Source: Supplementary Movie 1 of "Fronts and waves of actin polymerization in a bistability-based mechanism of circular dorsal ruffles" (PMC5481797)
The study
The authors combine live and fixed-cell imaging of cultured mouse NIH 3T3 fibroblasts (the parent line or its X2 derivative; which one is used here is not stated) with a mathematical model. They study circular dorsal ruffles (CDRs), ring-shaped, actin-based undulations of the top cell membrane that are linked to the uptake of extracellular fluid.

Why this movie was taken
It is the close look at actin within CDRs in a living cell. Actin filaments are labelled by transfection with pLifeAct-TagGFP2, shown in greyscale; brighter means more labelled actin. No growth factor (PDGF) was added. Single panel, live fluorescence imaging with a 40x objective at 37 °C and 5% CO2. The clock in the top left corner runs from 0.00 to 7.50 min over 151 frames, so about 3 s per frame. Scale bar 25 µm. Very bright areas look saturated, so detail inside them may be lost.

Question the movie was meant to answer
How is actin arranged within CDRs, and how, if at all, does that arrangement change over seconds to minutes?

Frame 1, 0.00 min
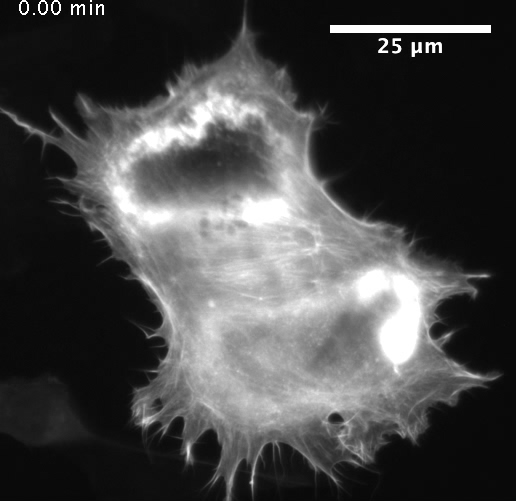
This fibroblast has already built a circular dorsal ruffle without added PDGF; in earlier work on the X2 derivative, the growth factors in ordinary serum were enough to start one (PMC4289068). In such ruffles, known from other work, Arp2/3 and N-WASP/WAVE drive branched actin assembly beneath the top membrane, raising a wall that travels as a wave and often closes inward, sometimes taking up fluid by macropinocytosis. LifeAct reports how much filamentous actin lies at each place, not its turnover directly.

Here dense actin forms a nearly closed, uneven belt about 25 µm across near one end of the cell. Its far side is jagged and folded, while the side facing the cell middle has saturated patches joined by a weaker stretch. Inside, the cell holds much less actin than outside, with only faint thin fibres left, so the ring separates two different actin states; the stress fibres probably have been dismantled or thinned there. Across the cell middle, parallel bundles persist. A second intense curved patch at the opposite end is probably another ruffle. Small dark round spots beside the ring could be vacuoles or macropinosomes that exclude actin.

One frame cannot show whether the ring is expanding or closing. The movie tests whether the depleted interior follows the front and whether its fibres return after the front has passed.

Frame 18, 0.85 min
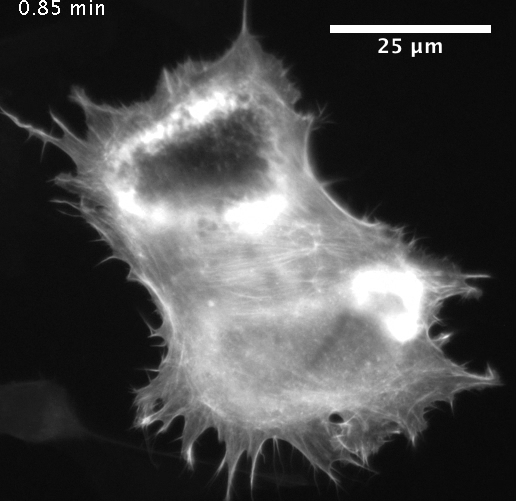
The ruffle is widening, and it does so unevenly. On the far side, the folded belt straightens and travels outward: its crest moves 1-3.5 µm toward the cell margin and the depleted interior follows by 1-2 µm, so the area inside the ring grows by about 10%. Filaments are therefore probably assembling ahead of the belt and being lost behind it, as expected of an outgoing actin wave; such waves leave actin-poor cortex behind them in other work (PMC4289068). At the far corner nearest the concave cell edge, the dense belt instead fades and leaves a speckled meshwork with small puncta, plausibly remnants of disassembled branched actin. The interior is not simply an actin-free hole.

Facing the cell middle, the saturated patch extends along the belt and slightly into the stress-fibre zone, so net assembly probably continues there. The neighbouring parallel bundles still persist.

The second ruffle's lower lobe draws back about 4 µm while its upper lobes join into a hooked arch around a small, dimmer hollow. Both ruffles reorganise within a minute, consistent with rapid turnover, although LifeAct cannot separate polymerisation from filament movement. Every frame is displayed with the same overall spread of brightness, so the movie ranks where actin is densest but cannot show its total rising or falling.

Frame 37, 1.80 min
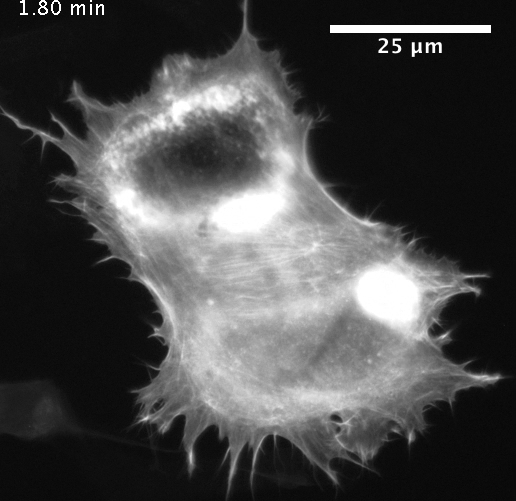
The smaller ruffle fills in while the large ring goes on opening. The second ruffle's hooked arch draws around its hollow, which is gone by about 1.5 min, leaving a compact saturated mass roughly 10 µm across as the lower lobe dims. This probably is a dorsal wall folding or contracting inward, although new assembly could also fill the gap. Saturation hides the interior, and no vesicle is seen to leave, so fluid uptake remains unproven.

In the large ruffle, the depleted interior rounds off and grows by a further 10% or so as the far belt creeps outward, more slowly than before. That belt also loses density and breaks into a granular band of puncta, so net loss now probably reaches the belt itself. Facing the cell middle, the saturated patch behaves differently: it keeps lengthening into the weaker stretch, and its inner face moves 1-1.5 µm into the interior. A new dense spot brightens on the belt beside the concave cell edge until about 1.7 min, then starts sliding toward that edge. Assembly and loss therefore remain local rather than uniform around the ring. No stress fibres reappear in the interior, while the bundles outside persist. At the far cell margin, a peripheral ruffle protrudes about 2 µm.

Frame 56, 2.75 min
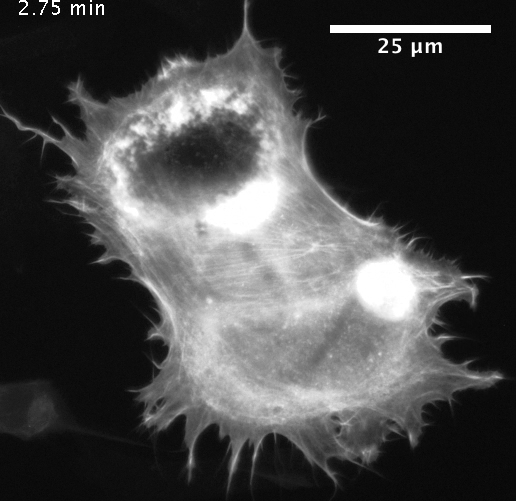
The large ring stops widening at about 2.0-2.3 min, and its actin is dividing into two kinds of wall: one breaking up, one still compact. On the far side, the belt splits from a granular band into dense clumps with dark gaps between them, and the gaps open toward the depleted interior. Filament loss is therefore patchy; clumps may be surviving branched networks, or membrane folds where actin is pulled together by contraction.

Facing the cell middle, the saturated patch thickens. Its end nearest the concave edge swells and moves 2-3 µm into the interior, but the rest of its inner face advances less than 1 µm and starts slipping back after about 2.3 min. Net assembly could shift the wall, but so could a tall wall leaning over. The dense spot beside the concave edge slides outward, almost 2 µm in all since about 1.6 min, and fades near the cell edge by about 2.1 min, leaving puncta; it may be a fragment of the front that ran outward and died there.

By 2.75 min the interior has lost roughly 6% of its peak area. It still holds scattered puncta and faint fibre traces, with no rebuilt stress fibres. The second ruffle rounds up further and shrinks slightly without clearly reopening, consistent with contraction after closure.

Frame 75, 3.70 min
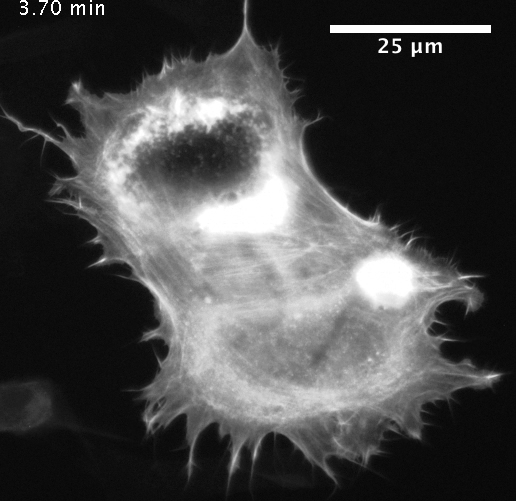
The large ring narrows even though its compact wall shifts outward. The depleted interior loses roughly 8% of its area because the far belt's inner face comes 1-1.5 µm inward over much of its length. This belt does not simply disintegrate: its central clumps regroup into a more continuous band by about 3.2-3.4 min, while its flanks thin into puncta. New branching or contraction could gather them.

The compact wall facing the cell middle continues its reversal. Its saturated patch lengthens at both ends, covering the last dark round spot beside it, and gains about 1.5 µm toward the concave cell edge, while its inner face retreats 1-2 µm and small dark gaps open there. Net assembly ahead with filament loss behind would explain this, although a tall wall changing its tilt could contribute. The interior keeps mobile-looking puncta but rebuilds no stress fibres, and the bundles beyond the wall persist.

The second ruffle opens a dim pocket about 2 µm wide at its lower side from about 2.9 min, then loses that side, shortening by about 2 µm. That asymmetric dimming fits disassembly after closure better than uniform contraction. From about 3.4 min an actin-excluding round spot roughly 1 µm wide shows at the receding edge. It could be a macropinosome, or an older vacuole uncovered as the ruffle retreats. The peripheral ruffle beyond the far belt dims to spikes, though the cell margin does not retreat.

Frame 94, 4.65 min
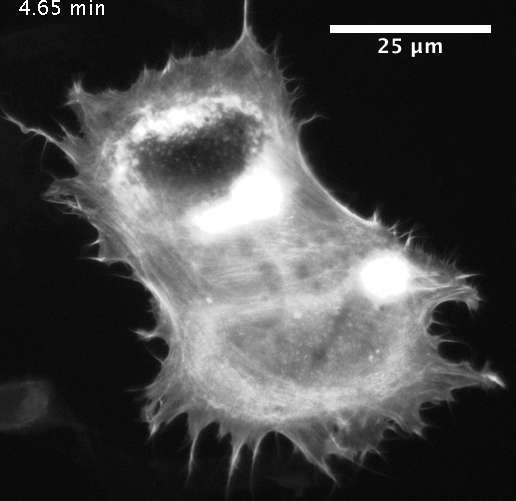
The ring narrows faster as its compact wall, which faces the cell middle, turns back inward, mainly after about 4.2 min. The half nearest the concave cell edge advances 2-3 µm into the depleted interior, covering the small dark gaps, while its outer corner withdraws about 1-2 µm. Net assembly ahead with loss behind could shift it, as could a tall wall leaning over. This wall has now moved in, out and in again within three minutes, so it wobbles about its position rather than travelling steadily.

The far belt consolidates. Its ragged outward spikes disappear and its inner clumps erode, leaving a narrower, smoother arc, while depletion advances 1-2 µm at the corner nearest the concave edge. Filament loss at both faces or contraction would fit. Overall the interior loses about 14% of its area, unevenly: it gives way before the compact wall while gaining a little at that corner. It still holds only puncta, with no rebuilt stress fibres.

The second ruffle shrinks from about 9.5 to 8.5 µm across, now mainly from the side toward the cell margin, while its lower side hardly moves. Local disassembly would explain the shift better than even contraction. The round actin-excluding spot persists just below it, clear of the ruffle's edge, so it is a lasting body rather than a flicker in the glare.

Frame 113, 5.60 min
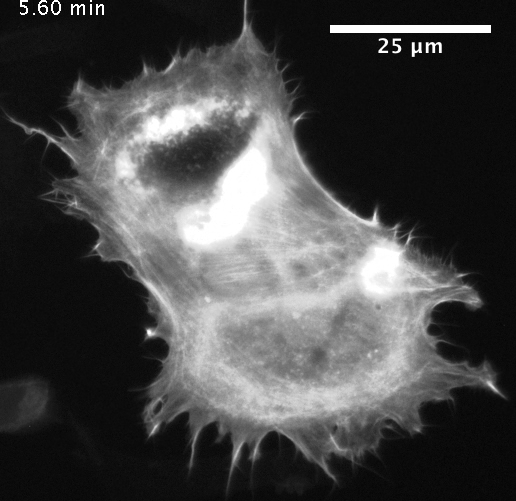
The ruffle's compact wall is turning, and its swing narrows the ring. Its end near the concave cell edge advances 2-3 µm along the ring's side and about 2 µm inward, while the opposite end grows 2-3 µm toward the cell middle and, from about 5.1 min, curls around a small dim gap. Opposite shifts within one wall suggest that assembly and loss, or tilt, are set locally. Where its outer corner has withdrawn, moderate actin with parallel fibres is visible; these fibres may have reformed or simply been hidden by glare.

The far belt erodes at its flanks and keeps a dense centre. At the corner near the concave edge, its puncta break into clumps, then give way to a smooth, straight border. The depleted interior becomes wedge-shaped and loses about another 15% of its area, still without rebuilt fibres.

The second ruffle first spreads a less dense veil about 1.5 µm toward the cell margin, at 4.9-5.3 min, so it can still extend while it shrinks. Its saturated core falls to about 7 µm and, from about 5.4 min, shows a small hollow. The core is therefore probably disassembling, though actin around an internalised vesicle could look similar. The round actin-excluding spot below it persists.

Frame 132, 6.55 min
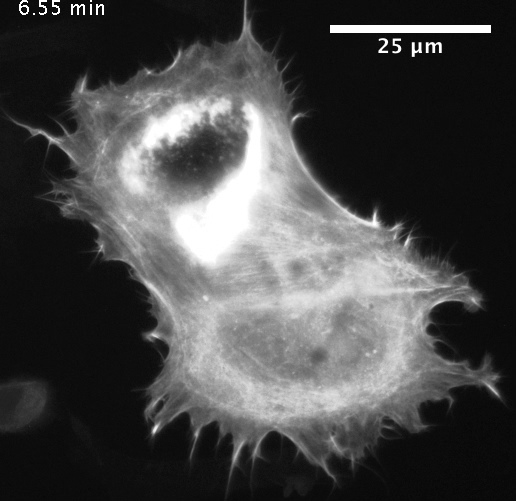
The ruffle is rebuilding its ring: the compact wall extends about 6 µm along the side near the concave cell edge, tapering to a thin tip that joins a small actin spot beside the far belt by about 6.4 min. The turning wall was therefore also re-closing the ring's outline. Actin assembly, probably Arp2/3-driven, would explain such directional growth better than tilt alone; the wall's wider saturated area is weaker evidence, because the display keeps that area constant across the frame as the second ruffle fades. The wall's inner face meanwhile pauses and slips back 0.5-1 µm, and its opposite end pushes about 3 µm over the parallel bundles, while its curled gap nearly fills. The far belt regains a continuous flank, which moves 1-2 µm inward with fine curved fibres lying just outside it. The depleted interior becomes rounder and about 15% smaller, with a weakly enclosed side, and still no rebuilt stress fibres.

The second ruffle vanishes: its core is hazy by 6.1 min, its margin side lingers as a short bar until about 6.2 min, and all is gone by about 6.5 min. Moderate actin and fine fibres are visible where it stood, either rebuilt or unmasked. Disassembly is the likelier reading of its hollow, since no coated vesicle remains there. The actin-excluding spot outlasts it and drifts about 1 µm toward the cell middle, as a vesicle would, but without a fluid marker it cannot be called a macropinosome.

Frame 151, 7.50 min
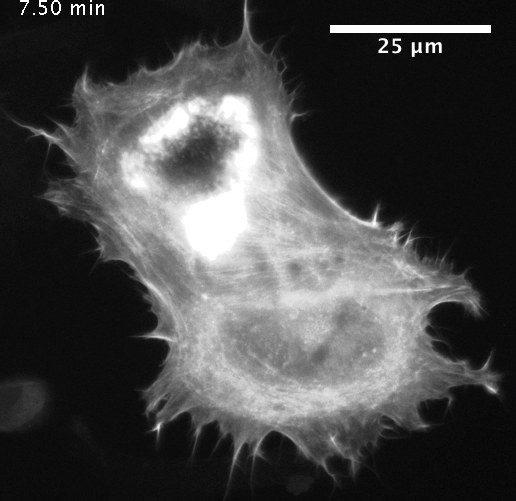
The ruffle's compact wall splits in two: one part becomes the side of a smaller ring, while the other condenses beside it. The split opens with a sudden step. Between 6.55 and 6.60 min, within one 3 s interval, a less dense veil more than 1 µm wide drops from the smooth wall onto the interior. Ruffles of this kind reach at most about 0.13 µm/s in other work (PMC4289068), so this is probably a tall membrane sheet toppling inward rather than assembly. The veil's edge then breaks into folds by about 6.85 min, and the arm becomes a broader, granular wall about 2 µm further in. From about 7.0 min its tip hooks toward the far belt and thickens into clumps, where local branched assembly may add to the folding.

The junction behind it dims, leaving a saturated block about 10 µm across. The block's curled gap fills by about 6.7 min and it edges almost 1 µm further over the parallel bundles until about 7.0 min, then draws back about 1 µm. This resembles the second ruffle's filling before it shrank, but saturation hides any vesicle.

The far belt breaks into separate dense segments. The depleted interior loses about 40% of its area, the fastest narrowing yet, down to about 11 µm, and still lacks stress fibres; by the last frame the ring has narrowed without closing. The actin-excluding spot where the second ruffle stood is still there.

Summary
This fibroblast carried two dorsal ruffles without added PDGF, probably built by Arp2/3-driven branched assembly; what triggered them is not reported here. Each stayed in flux as local gain and loss of filaments reshaped its wall.

The large ring began about 25 µm across, enclosing an actin-poor interior. It first widened: its far belt travelled outward and the interior grew by about a fifth, peaking near 2 min. It then narrowed, faster toward the end, to about 40% of its starting area (long axis from about 22 to 11 µm) without closing. The far belt broke into granules and clumps (1-3 min), partly regrouped (3.2-4.7 min), then split into dense segments. The compact wall facing the cell middle moved in, out and in again, turned (5.6 min) and extended toward the far belt (6.5 min). At 6.6 min it dropped a veil over the interior within 3 s, and by 7.5 min it had divided into a granular arm and a saturated block.

The second ruffle lost its central hollow by about 1.5 min, opened a dim pocket at one side (about 3 min), then shrank from about 10 to 7 µm, showed another hollow (from 5.4 min), and disappeared by 6.5 min. Parallel bundles elsewhere persisted, so this remodelling was largely local.

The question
The movie answers this partly. Actin is arranged in two contrasting zones: a dense, uneven belt and a depleted interior with puncta and, at first, faint fibres (0.00 min). Parallel bundles lie outside. This arrangement changes within a minute: the belt moves outward (0.85 min) and becomes granular (1.80 min), its walls reshape (3.70, 5.60 min), and the ring narrows (from about 2.3 to 7.50 min). Opening, reversal and narrowing match the life course of these ruffles in other work (PMC4289068). No stress fibres visibly return inside, but fibres are seen where walls withdraw, so the cortex may recover once an inward-moving front has passed.

LifeAct shows filament amount, not filament polarity, branching or turnover. Saturation hides structure in the densest walls, this flat view cannot separate wall height from filament density, and because every frame is displayed with the same brightness distribution, changes in total actin cannot be read.

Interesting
1. Fine fibres occupy areas vacated by the compact wall (5.60, 7.50 min), the far flank (6.55 min) and the second ruffle (6.55, 7.50 min). Stress fibres may rebuild within minutes, or may only have been masked by glare. Confidence in rebuilding is moderate to low. Unsaturated confocal or TIRF imaging with labelled myosin II would distinguish these.

2. A round, actin-excluding spot about 1 µm wide appears at the second ruffle's receding edge by 3.4 min, drifts 2-3 µm and lasts to the end. It could be a macropinosome or an older vacuole uncovered. I am confident it persists, not of its origin. A fluid-phase dextran pulse would decide.

3. The depleted interior keeps many puncta, clear at 3.70 and 5.60 min. They could be endocytic actin patches, remnants of branched networks or small dorsal protrusions. I am confident they exist, but not of their identity. Co-imaging clathrin, cortactin and a membrane marker, with Arp2/3 inhibition, would test this.

4. Opposite walls of one ring behave differently: the far belt is granular while the compact wall stays dense and smooth until its veil drops at 6.6 min. Supplementary Movie 4 of the same study shows a ruffle with a similar asymmetry. Local signalling, membrane tension or wall height could cause this. I am confident of the difference, not the cause. A PIP3 or active Rac sensor with fast three-dimensional imaging, followed by local Rac photoactivation, could separate these.

